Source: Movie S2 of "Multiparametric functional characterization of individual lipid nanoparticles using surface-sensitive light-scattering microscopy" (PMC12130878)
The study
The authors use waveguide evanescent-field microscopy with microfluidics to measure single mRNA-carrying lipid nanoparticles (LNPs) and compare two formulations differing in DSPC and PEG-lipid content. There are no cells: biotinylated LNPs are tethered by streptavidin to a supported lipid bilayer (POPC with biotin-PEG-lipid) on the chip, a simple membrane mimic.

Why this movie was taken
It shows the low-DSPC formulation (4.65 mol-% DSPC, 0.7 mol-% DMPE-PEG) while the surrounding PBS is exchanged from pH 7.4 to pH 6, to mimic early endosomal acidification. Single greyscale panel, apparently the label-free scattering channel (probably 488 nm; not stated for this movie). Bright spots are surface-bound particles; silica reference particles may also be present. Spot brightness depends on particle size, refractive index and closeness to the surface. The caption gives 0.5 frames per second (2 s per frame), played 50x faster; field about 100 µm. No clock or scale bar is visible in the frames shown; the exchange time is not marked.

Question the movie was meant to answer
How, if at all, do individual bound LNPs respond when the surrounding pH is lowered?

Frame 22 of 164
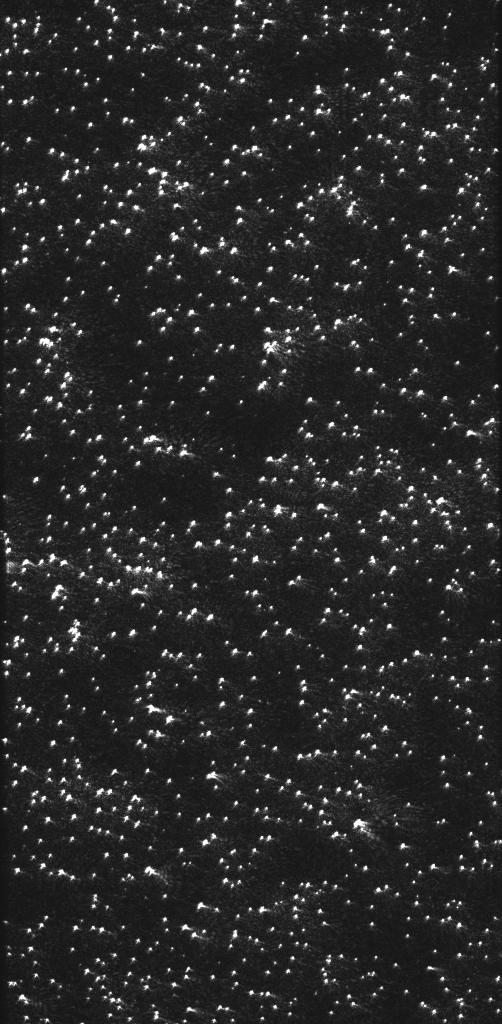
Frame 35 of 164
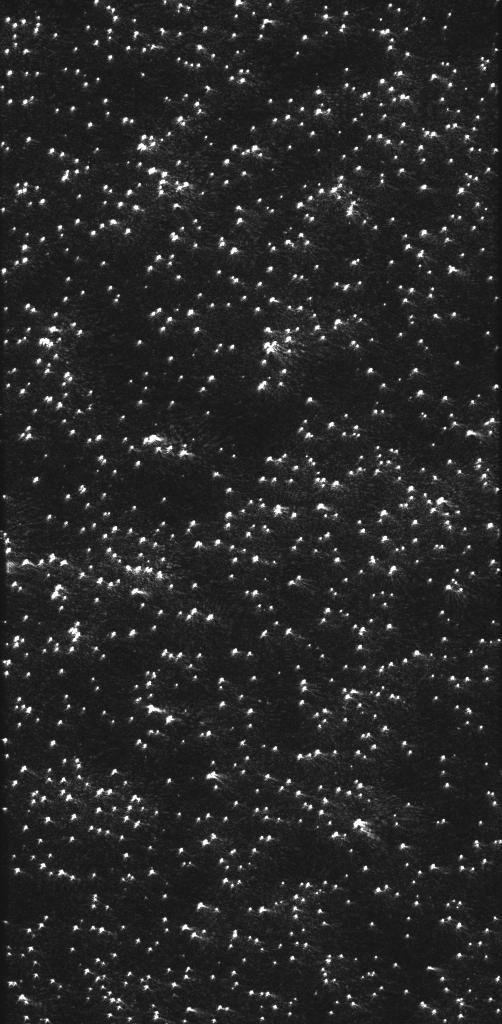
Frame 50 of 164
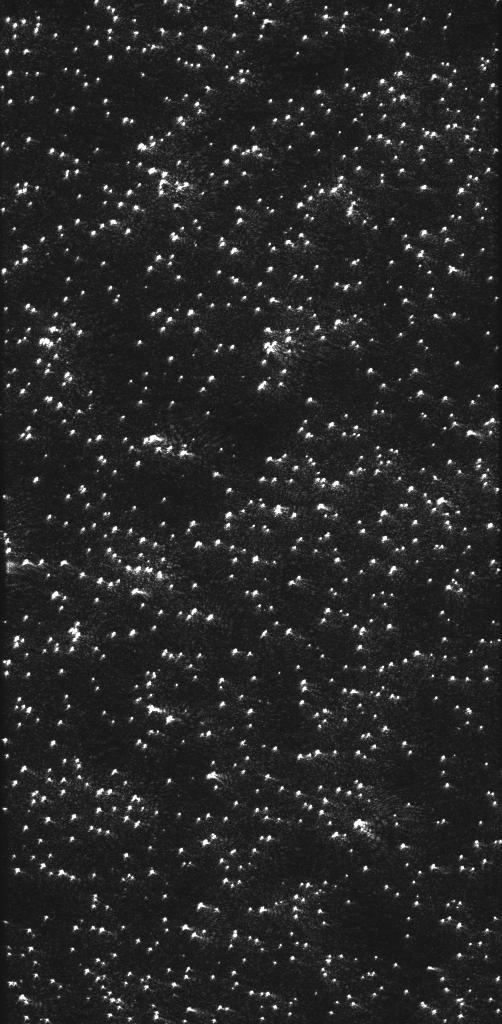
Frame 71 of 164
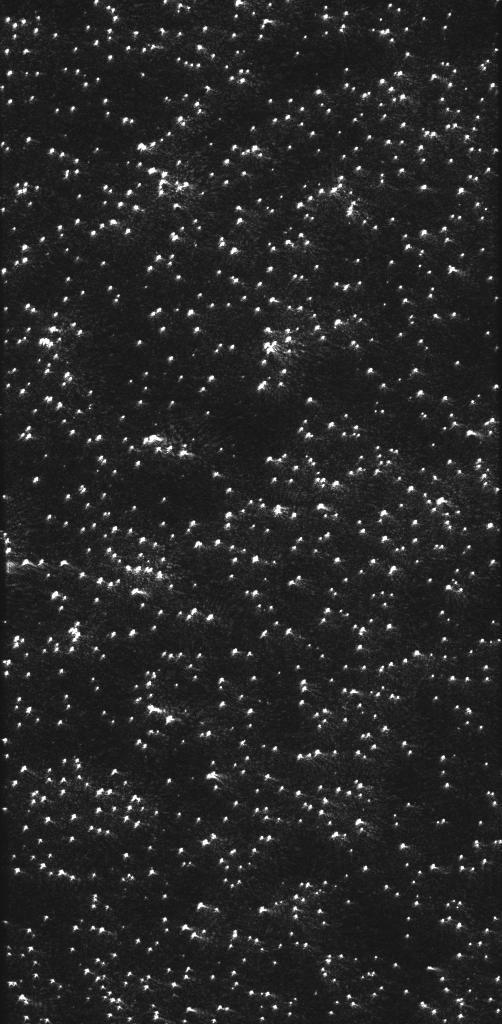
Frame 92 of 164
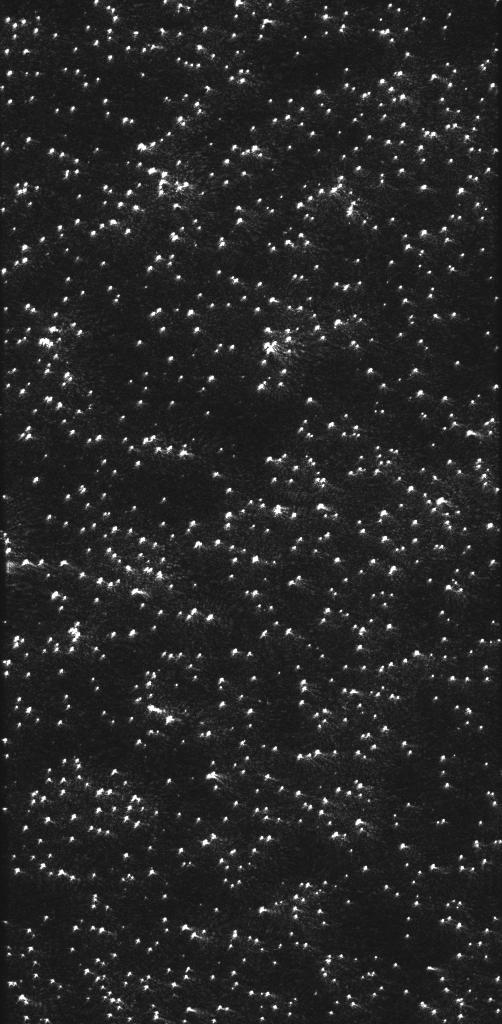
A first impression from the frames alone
A limited susceptible minority fails abruptly, then the failure rate collapses while about 86% of the particles are still present. Seen: no losses for about 36 s, then about 8, 70, 110, 134, 146 and 155 cumulative losses (of about 1,120) by 42, 68, 98, 140, 182 and 325 s (counts from the notes). The rate falls about thirty-fold from its peak although most particles remain, so the particles do not share one constant risk. Inference: a nominally single formulation contains at least two states, for example LNPs with a thin or incomplete DSPC/PEG surface, LNPs touching the bilayer, or LNPs sitting over bilayer defects. Alternatives are weakly tethered particles detaching, silica references among the survivors, or a transient stimulus.

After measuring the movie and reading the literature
Only some nanoparticles burst after mild acid
When the liquid turns mildly acidic, 149 of 1,174 bound spots (mostly mRNA nanoparticles) vanish abruptly, nearly all within about three minutes, and then losses almost stop; the paper already plots this, and the movie alone cannot show whether the survivors are a different kind of particle.

What this movie cannot decide comes first. It has no same-pH control, no silica label and no further acid step, and the one decisive model test came out ambiguous.

What is seen is firm. Of 1,174 tracked spots, 149 (12.7%) vanish, starting at frame 20, about 40 s into the movie. By frame 94, 144 have gone, and five follow in the last 70 frames. Almost every drop takes one 2 s frame and leaves under a tenth of the signal in the median particle. Drift is small, and the same detector run backwards finds no arrivals. The risk falls from 10.7% per minute at 40 to 80 s to 0.18% after 200 s; the latter rests on four losses, and partial drops raise the late count, so the fall is better called several tens of fold.

The wave was not seen in the other formulation: 10 of 935 spots were lost in the high-DSPC movie, where the detector recovered 100 of 100 planted losses. That is below the paper's 4 to 7%. Only one low-DSPC movie exists, so repetition rests on the paper's own figures.

The cause is inferred. The paper supports fusion or collapse by showing lipid loss in most drops and no stepwise change without a bilayer. The existence of two particle states is not shown. A constant risk is rejected, but a non-responding class and a uniform population under a fading risk fit equally (AIC 2143 and 2142). Brightness and position do not predict loss, and neighbouring losses are not significantly clustered over all radii (global p 0.062).

Outside data tilt the balance toward real differences. The source reports a limited fraction even after tens of minutes at pH 6. The same group's 2024 study found about 40% of low-DSPC particles unfused at pH 5.6 and concluded that particles within one formulation differ. Yet fusion was far lower on planar than on nanoporous support, so the limit may lie in the site as much as in the particle. Silica, at about a tenth of the LNP coverage, is unlikely to be most survivors.

Nothing here is a new finding. Figure 5C plots the lag, wave and plateau; its legend cites this movie; Figures S11 and S16 compare affected particles with the rest. What remains is a waiting-time comparison that the searched text does not contain and that cannot separate the two readings. Thin coats, contact with the bilayer and bilayer defects stay untested.

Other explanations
1) Uniform population, transient common risk: fits equally (AIC 2142 v 2143). Against: the paper still reports only 10 to 25% after tens of minutes at pH 6, and about 40% of low-DSPC LNPs stayed unfused at pH 5.6 in the 2024 study. About 0.25.
2) Site or support limitation (one form of unequal competence): for, below 15% fusion on planar glass against up to 60% on nanoporous silica. The spatial test in this movie is not significant: 37 lost pairs within 20 px against 25 expected (single p 0.014), but across eight radii global p is 0.062. About 0.4 as a main contributor.
3) Silica as most survivors: stated coverage about 0.01 against 0.1 LNPs per square micron, so a small share; not identified in this movie. Below 0.05.
4) Whole-particle detachment: not separable here; against, lipid-loss data, no-bilayer control, and 17 sharp drops that stop between 40 and 60% of the start (149 to 166). About 0.07.
5) Drift, focus or detection artefact: below 0.01.
6) Flow front: median loss frames 31 to 41 across strips with no consistent sweep.

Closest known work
Nearest: PMC12130878 (source, opened) reports and plots the same wave, plateau and fused versus unfused comparison. Next: PMC11363135 (ACS Nano 2024, opened): low- and high-DSPC LNPs, fusion of 3, 54 and 10% at pH 6.6, 6.0 and 5.6, mostly within 100 s, about 40% not fusing, and an explicit conclusion of heterogeneity within one LNP population; it already did the proposed further pH step. Differs: anionic POPS bilayer, mainly nanoporous silica, fluorescence. PMC9798854 (passages opened): stepwise intensity change in about 20 to 30% of LNPs. PMC12673520 (passages opened): serum raises fusion. PMC4755761 (search abstract only): inactive fusion proteins on single virions, an analogue. Left as new: only the waiting-time model comparison on one movie, which is inconclusive.

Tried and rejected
Constant-risk, stretched-exponential and lognormal single populations rejected; two-exponential no better than non-responders; transient common risk not rejected. Brightness and position as predictors: not significant. Neighbour distance: 12 to 13% lost in every bin. Clustering of losses: global p 0.062; nominal excesses at 20 px (p 0.014) and 60 px (p 0.028) did not survive that correction. Time-coupled neighbour losses: 2 seen, 2.3 expected. Brightening before loss and a different early response of later-lost spots: none in the medians. Cannot be run: same-pH exchange, silica identification, longer or lower pH on this field.

